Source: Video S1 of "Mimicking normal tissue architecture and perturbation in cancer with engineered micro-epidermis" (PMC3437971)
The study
The authors seed small groups of primary human epidermal keratinocytes (from neonatal foreskin) on collagen-coated disks or rings, surrounded by a polymer brush that resists cell attachment. They study how the groups organise and test the roles of the cytoskeleton, cell-cell junctions and cancer origin.

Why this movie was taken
It is the live record of untreated cells on a ring, without any drug; a companion movie shows cells given blebbistatin, a myosin II inhibitor. The collagen I ring is 100 µm in outer diameter with a central non-adhesive patch 40 µm wide. Cells were seeded undifferentiated in complete FAD medium, and unattached cells were washed off before filming. It is a single panel of live DIC (transmitted light, greyscale) with no fluorescent markers, so colours and protein levels are not reported. Filming began 2 h after seeding, one image every 10 min for about 24 h, played at 10 frames/s. Image width 105 µm; no printed clock or scale bar.

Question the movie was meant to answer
How do the cells spread, move and position themselves on the ring and relative to its non-adhesive centre over time?

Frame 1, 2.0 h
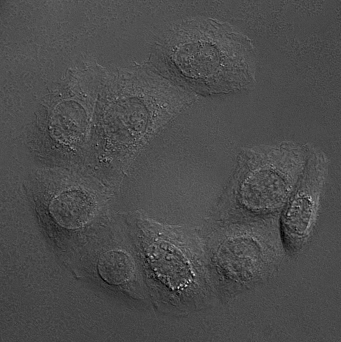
The system is a small group of primary human keratinocytes, the cells that build the epidermis, confined to a ring of collagen I. Their integrins can grip the collagen, but not the polymer brush outside it or the patch at its centre. Keratinocytes generally spread by pushing out actin-rich lamellipodia, pull on their adhesions with myosin II, and couple to neighbours through cadherin junctions and desmosomes. The experiment asks how these activities position cells when the geometry offers them both an outer edge and a hole; this untreated group is the reference for myosin II inhibition.

At 2 h the cells have already attached and flattened: nine nuclei are visible, most within broad, thin cytoplasm. Refractile granules, probably vesicles or lipid droplets, cluster around several nuclei. The cells trace an incomplete ring, with collagen apparently still unoccupied between the uppermost cell and the pair on the right, while the centre stays empty. Several cells already abut, though DIC cannot show whether junctions have matured. One upper-left cell holds a strikingly straight edge facing the hole rather than following its curve, probably an actomyosin-tensed border bridging between adhesions. The narrow, thicker cell at the far right is less spread and lies along the outer rim against its neighbour.

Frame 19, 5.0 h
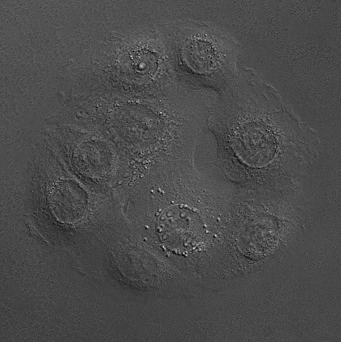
The keratinocytes have closed the ring and are now extending over its non-adhesive centre. The narrow cell at the far right was not simply poorly spread but migrating: it moved along the collagen to the unoccupied sector, compacted near 3.5 h, then flattened and joined the uppermost cell by 4 h. Nine nuclei remain, so its brief rounding was probably retraction rather than division.

The uppermost cell and those on the right advanced counterclockwise, while the left-hand cells barely circulated and became crowded, so this is not yet coherent rotation.

Once enclosed, the hole narrowed from a smooth oval to a small opening beside the right-hand cell. The upper-left and vesicle-rich lower cells contribute most, their nuclei shifting inward. The straight edge noted at 2 h became a smooth concave arc, consistent with a tensed actomyosin border. Cytoplasm probably bridges the patch, anchored to collagen and neighbours, although crowding may help and DIC cannot exclude attachment to deposited matrix.

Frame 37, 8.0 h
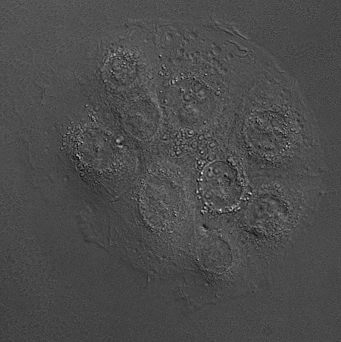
The keratinocytes have sealed the remaining hole, by about 5.5 h, and are now rearranging as a continuous sheet that has not reopened. All nine nuclei persist, so this reflects migration rather than division.

Most outer cells circulate counterclockwise: the two uppermost slide down the left side, the lowest crosses to the lower right and the vesicle-rich cell climbs rightward. The lower-right cell first moves inward, then reverses after 6 h, while the right-hand cell stays nearly in place. Two inner left cells move the opposite way, and one upper cell passes outside them. Such neighbour exchange implies remodelling junctions and differing traction, so this is still shear rather than rigid rotation. The displaced inner cell then spreads broadly into the vacated upper collagen, its vesicles reaching the outer rim.

About four nuclei now surround the centre, probably over the unseen patch. These cells are probably suspended from collagen-anchored cytoplasm and neighbours, although deposited matrix remains possible.

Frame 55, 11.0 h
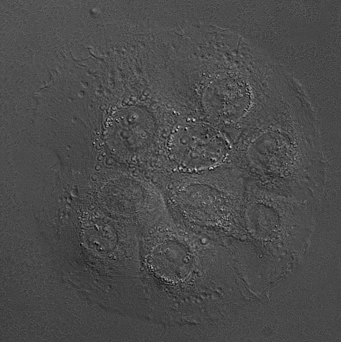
The keratinocytes have converted their earlier shear into shared counterclockwise rotation: all nine nuclei now move in the same sense. The left-hand cells lead throughout, while those on the right stall or drift slightly backward until about 9 h, then join. The inner cells that had opposed the flow have reversed. Left outer nuclei travel roughly 100° around the centre, right outer ones only about 35°, so the group still slides internally rather than turning rigidly.

Probably, neighbours align their front-rear polarity through cadherin junctions and lamellipodial traction, with the adhesive boundary turning movement into circulation. Broad lamellae fill the left and lower margins, rounding the group.

The nuclei sort into five outer and four inner, the inner set probably over the non-adhesive patch, yet still carried around, presumably by neighbours or by their own collagen-anchored cytoplasm. Smooth, straight-edged areas appear between lower cells from 9.5 h; DIC cannot distinguish thin lamellae from small gaps.

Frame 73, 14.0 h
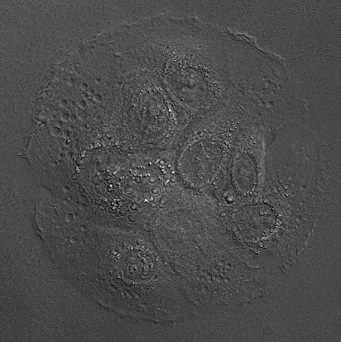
The keratinocytes keep rotating counterclockwise, at roughly 35° per hour until about 12.5 h, and then the rotation falters to about 10° per hour. The leaders have switched: the upper and lowest nuclei and two inner ones sweep roughly 55–70° around the centre, while the outer lower-left one, which led before, advances only about 30° and crowds. The inner vesicle-rich cell slides across the middle until it is pressed against or overlaps its vesicle-rich neighbour on the left. The right-hand cell first gains about 45°, then after 13 h moves back and inward, keeping only about 30°; its nucleus narrows, leaving smooth, probably thinly covered collagen outside it.

Traction therefore probably varies from cell to cell, with slow cells blocking those behind. Arc-shaped ridges between cells, clear from 12.5 h, are consistent with tensed or overlapping junctions, though DIC cannot show actomyosin. Broad lamellae still reach the rim and ruffle at the upper right, so protrusion persists. Round vacuoles 3–4 µm wide gather in the left-hand lamella outside the vesicle-rich pair from about 12.5 h, possibly macropinosomes.

The upper nucleus moves inward, so inner and outer positions remain exchangeable. A bright rounded body drifts over the upper right and top from about 11.3 to 12.2 h and is gone by 12.3 h; with nine nuclei still present, it was probably a loose cell above the group, not a mitosis.

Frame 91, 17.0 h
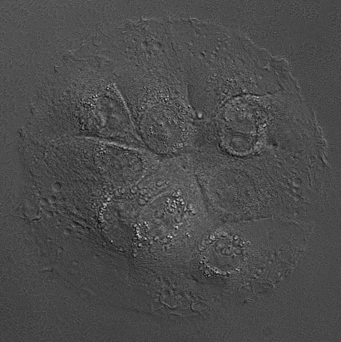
The keratinocytes recover from their stall and turn together again, now closer to a single body. All nine nuclei advance counterclockwise, most by about 45–65° around the centre; the innermost covers nearly 90°. The vesicle-rich pair and lowest cell barely move at first, then catch up, so the blockage was temporary. The pinched right-hand cell regains a rounder nucleus by 15 h and spreads back over the smooth collagen, probably restoring traction there.

Cell borders straighten into ridges converging near the centre, giving a pinwheel of wedge-shaped cells. Tensed, partly overlapping junctions would explain this, and could transmit each cell's pull to its neighbours.

Four nuclei probably remain over the patch, but the two innermost shift outward, leaving nucleus-free cytoplasm at the very centre. Meanwhile the two right-hand cells collide, and by 16.5 h their nuclei share one rounded outline with an internal border. They are probably compressed or overlapping rather than dividing, since the nuclear count is unchanged.

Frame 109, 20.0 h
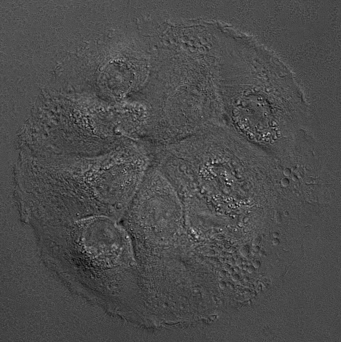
The keratinocytes now rotate as a nearly single body, faster than before: all nine nuclei sweep about 80–100° counterclockwise around the centre, the inner member of the former right-hand pair perhaps 120°. No sector stalls, unlike before 15 h. The spread in angular advance is now small compared with the overall turn, so most cells keep their neighbours. Probably the cells' protrusions have aligned and the junctions transmit traction around the group; DIC shows neither directly.

The paired nuclei with the shared outline separate into distinct outer and inner nuclei while travelling to the upper left, supporting compression or overlap rather than division. The vesicle-rich pair still overlaps but no longer blocks its neighbours.

The pinwheel borders persist through the turn, bending and reconnecting around a nucleus-free centre, so junctions remodel without reopening the hole. Large round vacuoles cluster behind the ruffling lower rim from 18 h and travel with the flow; they are possibly macropinosomes.

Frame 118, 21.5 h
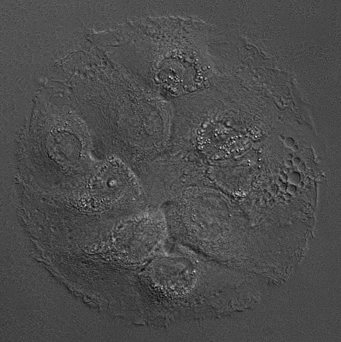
The keratinocytes keep rotating counterclockwise as one body: all nine nuclei advance about 35–55° around the centre in 1.5 h. That matches the previous pace of about 30° per hour. No sector stalls and neighbours keep their order, so junctions and aligned protrusions probably share traction well across the group.

The inner cells also rearrange radially. The two lower inner nuclei shift outward by about 6 µm, leaving several nuclei around the patch's probable margin and a broader nucleus-free centre. Smooth material fills that centre from about 21.3 h; it is probably thin cytoplasm pulled between cells, though DIC cannot exclude a small gap. The sharp pinwheel point loosens as its borders separate, so the central junctions are still remodelling under tension.

The vacuoles behind the ruffling rim ride to the right-hand side. They look small around 20–20.5 h, then from 20.7 h become fewer and larger again, up to about 4 µm, no bigger than the largest at 18.3–19 h. This suggests fusion, swelling or fresh uptake at the ruffles, consistent with macropinosomes but not proof of them. The vesicle-rich pair stays pressed together without slowing the turn.

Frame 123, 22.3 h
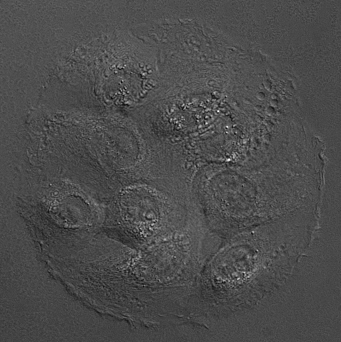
The keratinocytes keep turning counterclockwise together, and faster, at about 40° rather than 30° per hour: most of the nine nuclei advance about 30–40° around the centre in 50 min. The lower inner nucleus is the exception, covering only about 20° as it moves outward. The inner cell behind it gains about 40°, moves inward and presses up against it, its body changing from wedge-shaped to compact. The lowest cell instead pulls ahead, and from 21.8 h smooth material spreads between these parting neighbours, probably a thin lamella or stretched cytoplasm, though a small gap is possible. The group therefore still slides locally without stalling, so junctions probably transmit traction while yielding to differences in speed.

The cells keep broad, ruffled lamellae along the rim, and the centre stays nucleus-free.

The vacuoles ride to the upper right, but the largest are lost after 21.7 h and those remaining look smaller. The swelling noted earlier has not continued; macropinosome shrinkage would fit, although a focus change could contribute.

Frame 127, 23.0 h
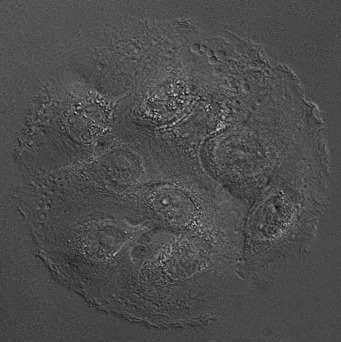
The keratinocytes keep rotating counterclockwise as a group, at much the same pace: most of the nine nuclei advance about 20-32° in 40 min. Within that turn, neighbours are now changing places. The inner cell that had pressed against the lower, slower one gains roughly 45° and draws level with it on the inside, while the slower cell covers only about 15°. The passing nucleus comes close to the ring's centre, encroaching on the nucleus-free zone and probably lying over the patch. Its junctions must therefore yield as it slides past, without halting those behind.

The left-hand cell follows, tapering toward the passing cell as if pulled by a shared junction. The smooth area between them shrinks. Ahead, the lower-right cell moves up the right side with a sharp, straight rear edge, leaving collagen that looks bare or thinly covered; the ruffled lower rim trails behind.

The vacuoles reach the top still round and up to about 3 µm wide, so the shrinkage suggested earlier has not continued.

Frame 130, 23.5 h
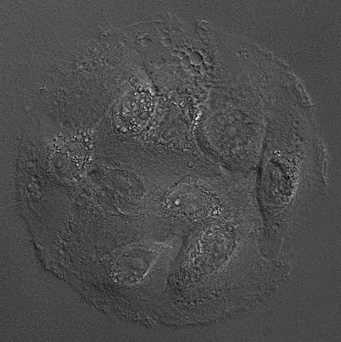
The keratinocytes have returned to turning almost as one body: eight of the nine nuclei advance about 19-26° around the centre in 30 min, and the inner passing cell about 30°. That cell stays alongside its outer neighbour and drifts slightly away from the centre, so the exchange is incomplete and the nucleus-free zone reopens a little. Junctions there probably slip, then hold again.

The lower cell elongates as it moves up the right side, and its broad ruffled lamella spreads over the collagen that looked bare or thinly covered at 23 h. The cell ahead has stretched into a spindle with a narrowing tail, as expected when myosin II pulls in a rear still held by adhesions. Advance and retraction thus hand collagen from one cell to the next.

Vacuoles gather at the upper rim by 23.3 h; by 23.5 h there are fewer, with one about 4 µm wide, consistent with fusion.

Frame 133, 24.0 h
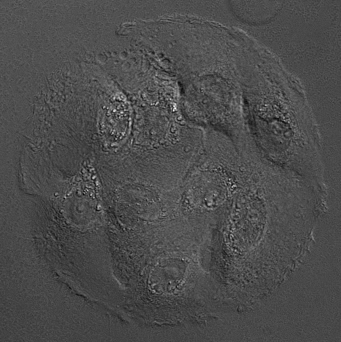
The keratinocytes keep turning counterclockwise at a similar pace: all nine nuclei advance about 18-31° around the centre in 30 min. The vesicle-rich pair near the top is slowest, while the upper-right cell gains on it and presses up against a sharpened shared border, so local speeds still differ without stalling the group.

The spindle-shaped right-hand cell releases its tail by 23.7 h and shortens as it moves up, consistent with adhesion release and myosin II contraction. The following cell's lamella spreads along the collagen behind it. By 24.0 h the same handover appears at the top: a broad lamella, probably from the upper-right cell, sweeps along the rim with a blunt front, outside the vacuole-bearing cytoplasm, which has drawn inward.

The upper-right cell's rear becomes a concave arc drawn to a point, as if a junction still tethers it to inner neighbours. The inner passing cell remains beside its outer neighbour, and the centre stays nucleus-free. The 4 µm vacuole is no longer evident, so enlargement is again not sustained.

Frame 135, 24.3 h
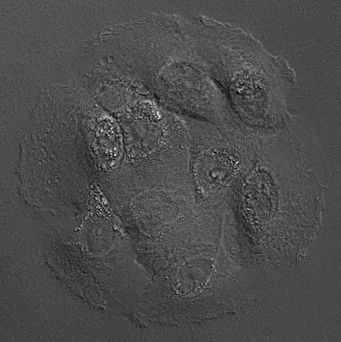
The keratinocytes keep circulating counterclockwise while the right-hand cell clears its rear. All nine nuclei advance about 14-29° around the centre in 20 min, the inner passing cell the most and the lowest cell the least, so the turn has no stall and even quickens, from about 47° to 57° per hour.

The right-hand cell's tail release at 23.7 h was only partial. By 24.2 h its remaining trailing lamella is drawn to a sharp point, and by 24.3 h it has rounded up beside the nucleus, leaving fine threads outward that are probably retraction fibres on the last adhesions. Myosin II contraction would explain this. The vacated collagen looks bare at first, then regains a faint, textured lamella from the following cell.

At the top, the blunt lamella advances farther along the rim and the vacuole-bearing cytoplasm withdraws inward. The cell behind that front loses its concave rear, which straightens as the pointed tether disappears, so that junction probably slid or let go. The smooth pocket beside the lowest cell enlarges, then narrows to a wedge, and the centre remains nucleus-free.

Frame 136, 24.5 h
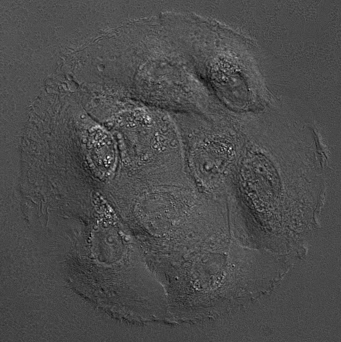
The keratinocytes keep circulating counterclockwise, and the handover of collagen now runs around most of the rim. In 10 min the right-hand and top nuclei advance about 13-15° around the centre, the left and lower outer ones about 7-10°, and the lower inner one only a few degrees. All nine nuclei persist, so the group still slides internally while turning.

The upper-right cell draws its rounded rear into a point, with fine probable retraction fibres trailing from it. Behind it, the next cell's lamella extends along the vacated collagen and folds into a ruffle at the rim. That right-hand cell in turn pulls up a straight rear, and the lowest cell spreads a smooth lamella beneath it.

The smooth area behind the lowest cell now has a sharp, curved front, so it is more likely the lower-left cell's advancing lamella than a gap. The top lamella fills the upper-left indentation, bringing its front against the vacuole-bearing cytoplasm. The centre remains covered and nucleus-free.

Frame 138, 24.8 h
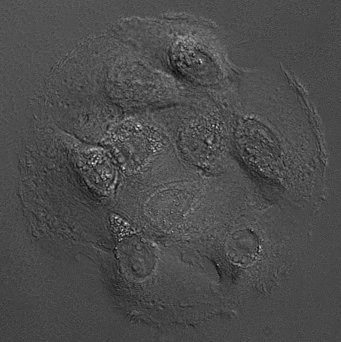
The keratinocytes keep rotating counterclockwise, with outer cells handing collagen to those behind while inner cells bunch up. Most of the nine nuclei advance about 13-25° around the centre in 20 min; the inner passing cell gains about 30°, but the inner vesicle-rich cell only a few degrees. The passing cell closes on it and becomes more compact, so junctions here probably yield or compress.

The lower-left cell pulls in its rear, baring lower-left collagen, while the left-hand cell's lamella trails behind it with a thin strand, possibly a retraction fibre. A smooth wedge opens at 24.7 h behind the lowest cell, whose rear then shortens and thickens; the lower-left cell's folded lamella advances to meet it, supporting the earlier lamella reading. On the right, a ruffled lamella extends along the rim behind the upper-right cell, whose rear ends in a fine tether. Myosin II probably drives these retractions as actin-based protrusion follows. The top lamella still advances, while the centre remains covered and nucleus-free.

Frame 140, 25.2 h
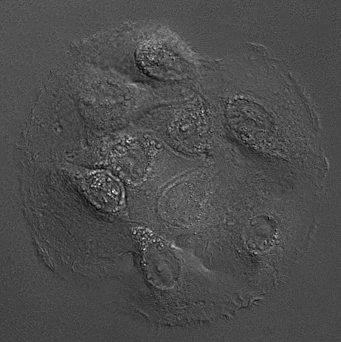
The keratinocytes keep rotating counterclockwise, and the inner crowding eases: the inner vesicle-rich cell, which had nearly stalled, gains about 15-20° around the centre in 20 min. All nine nuclei advance, by about 11-25°, with the lowest cell slowest. The passing cell drifts slightly outward and pushes a tapered front between its upper neighbours, so junctions probably still slip without halting the group.

Collagen handover continues. The left-hand cell's lamella now covers much of the bared lower-left collagen and ruffles at the rim. On the right, a lamella advances along the rim toward the top cell, whose rear shortens and leaves fine radiating threads, probably retraction fibres. The lowest cell's thick rear edge softens by 25.0 h, then a sharp ridge rises ahead of the lower-left nucleus, probably a fold or overlap where that cell's front meets its neighbour. Actin-driven protrusion thus probably keeps refilling what myosin II-driven retraction vacates. The centre stays covered and nucleus-free.

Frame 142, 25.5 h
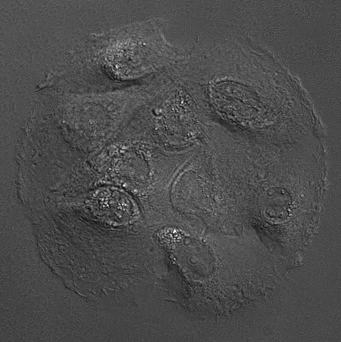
The keratinocytes are still rotating counterclockwise as a connected group. In 20 min most of the nine nuclei advance about 14-20° around the centre. The inner vesicle-rich cell again lags, by roughly half, while the lower inner nucleus gains about 25°, so inner cells still slip against their neighbours.

Collagen handover continues. The ridge ahead of the lower-left nucleus flattens by 25.3 h into a smooth lamella that follows the thickened rear of the lower-right cell, so it was probably a raised leading edge. That lower-left cell then thickens its own rear, trailing probable retraction fibres, as the left-hand lamella spreads behind it. The top cell pushes a folded front along the rim while its rear draws into a concave edge with threads, consistent with myosin II pulling against the last adhesions.

The borders between the top, upper-left and inner passing cells straighten, suggesting junctional tension. The centre remains covered, so this untreated group keeps circulating without reopening the hole.

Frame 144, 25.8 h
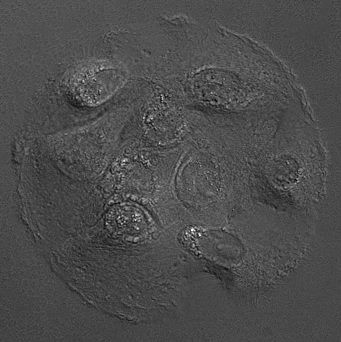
The keratinocytes keep rotating counterclockwise, and the top cell now completes the rear retraction it had begun. Over 20 min all nine nuclei advance, most by about 15-20° around the centre; the lowest outer cell and the retracting top cell move most, about 22-24°, as expected if shedding a rear frees a cell to advance.

The top cell's concave, thread-bearing rear collapses by 25.7 h. By 25.8 h the cell body is compact and raised around its nucleus, with fine threads radiating toward the rim, probably retraction fibres left on the last adhesions as myosin II pulls. Its folded front still moves down the left rim, while the upper-right cell's thin lamella spreads over the vacated collagen and ruffles at its edge.

The lowest cell repeats the cycle: its rear shortens into a thick tail, leaving a concave notch of bare-looking collagen, and the lower-left lamella advances toward it along the rim. Front and rear thus stay aligned with the turn, probably sustaining it. The centre stays covered and nucleus-free.

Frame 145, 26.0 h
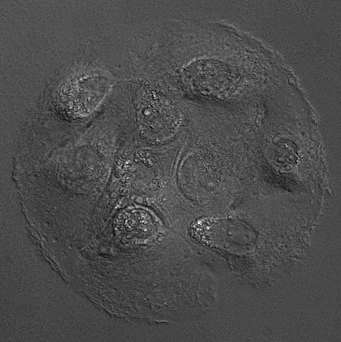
The keratinocytes keep rotating counterclockwise, and the collagen vacated at the lower rim is quickly reoccupied. In 10 min most of the nine nuclei advance about 6-10° around the centre, the right inner one fastest at about 15°. The inner vesicle-rich cell barely moves again and the passing cell gains only about 5°; a straight border now marks the vesicle-rich cell's contact with the left-hand cell, consistent with junctional tension or shear.

The lower-left cell's lamella advances roughly 11 µm along the rim into the notch, about 1 µm/min, a pace consistent with actin-driven protrusion. Ahead of it, the lower-right cell's thick tail flattens and draws in, leaving fine threads, probably retraction fibres.

The top cell stays compact and moves down the left side, with a thin strand still reaching toward its inner neighbour, possibly a junctional tether. The upper-right cell's lamella smooths out over the collagen behind it as its rim ruffle disappears. Three inner nuclei probably lie over the patch, two of them now centred only 7-9 µm from its middle, so the nucleus-free centre has narrowed to a strip between them while staying covered.

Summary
Keratinocytes grip the collagen ring through integrins and couple to neighbours through junctions. Probably, actin-driven lamellipodia push their fronts and myosin II retracts their rears. At 2 h nine cells form an incomplete ring around an empty centre. One migrates into the free sector, closing the ring by 4 h. Cytoplasm then covers the centre by about 5.5 h, probably held by collagen-anchored cell parts and neighbours; in other work, keratinocyte sheets sealed larger non-adhesive gaps with contractile actin cables and stayed suspended over them (PMC4309897).

From 5 to 8 h the cells shear past each other. After about 9 h all turn counterclockwise, falter near 12.5–14 h, then recover. By 17–20 h they rotate almost as one body, at about 30° per hour, with pinwheel-like borders. The turn then quickens to about 40° per hour near 22 h and 50–57° per hour after 24 h. Most cells make roughly one full turn between 17 and 26 h.

From about 23 h, retracting rears vacate collagen that followers' lamellae quickly refill, while inner cells slip past neighbours. The cell number stays at nine and the centre never clearly reopens.

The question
The movie answers this clearly for this one group. The cells spread around the ring and then over the non-adhesive centre, rather than leaving it open (compare 2.0 h with 17.0 h; sealing occurs by about 5.5 h). They move from uncoordinated shear to persistent counterclockwise rotation, seen in successive frames from 9 h onward. About five nuclei lie outside and three or four inside or at the margin of the probable patch. Membership changes: two of the four inner cells at 11 h are outside by 26 h. A nucleus-free central zone, broad at 21.5–22.3 h, narrows to a strip between inner nuclei by 26 h.

The mechanism is answered only partly. The patch is unseen and DIC reports neither forces nor junctions. Myosin II dependence needs the companion movie, and generality needs more groups.

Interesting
1. *Rotation emerges after opposition, then speeds up.* The inner left cells first move against the flow, then reverse. Cells probably align polarity through contact. I am confident of the reversal and the quickening, less so of the cause, and one movie cannot show a handedness bias. Confinement alone need not be the driver, since unconfined intestinal epithelial colonies also rotate (PMC9943890). Test: score direction and speed in many rings and disks, then block cadherins or Rac1.

2. *Vacuoles recur in the outer lamellae.* Clusters form at the left from about 12.5 h, behind a ruffling lower rim near 18 h and again near 21 h, mostly outside the vesicle-rich pair; they reach about 4 µm each time and then shrink or vanish. They could be macropinosomes that recycle membrane or fluid; confidence is low to moderate, as focus may contribute. Test: feed fluorescent dextran and inhibit macropinocytosis with EIPA.

3. *Inner cells occupy a different niche.* They probably contact less collagen, and the vesicle-rich inner cell repeatedly lags after 24.5 h. In other work, restricted matrix contact promotes keratinocyte differentiation, but contact with a neighbour reduces that response (PMC9810539), so position might influence fate only weakly here. This is a guess, because cells still exchange places. Test: use a live involucrin reporter with nuclear tracking, plus staining for integrin adhesions and deposited laminin-332 over the patch.

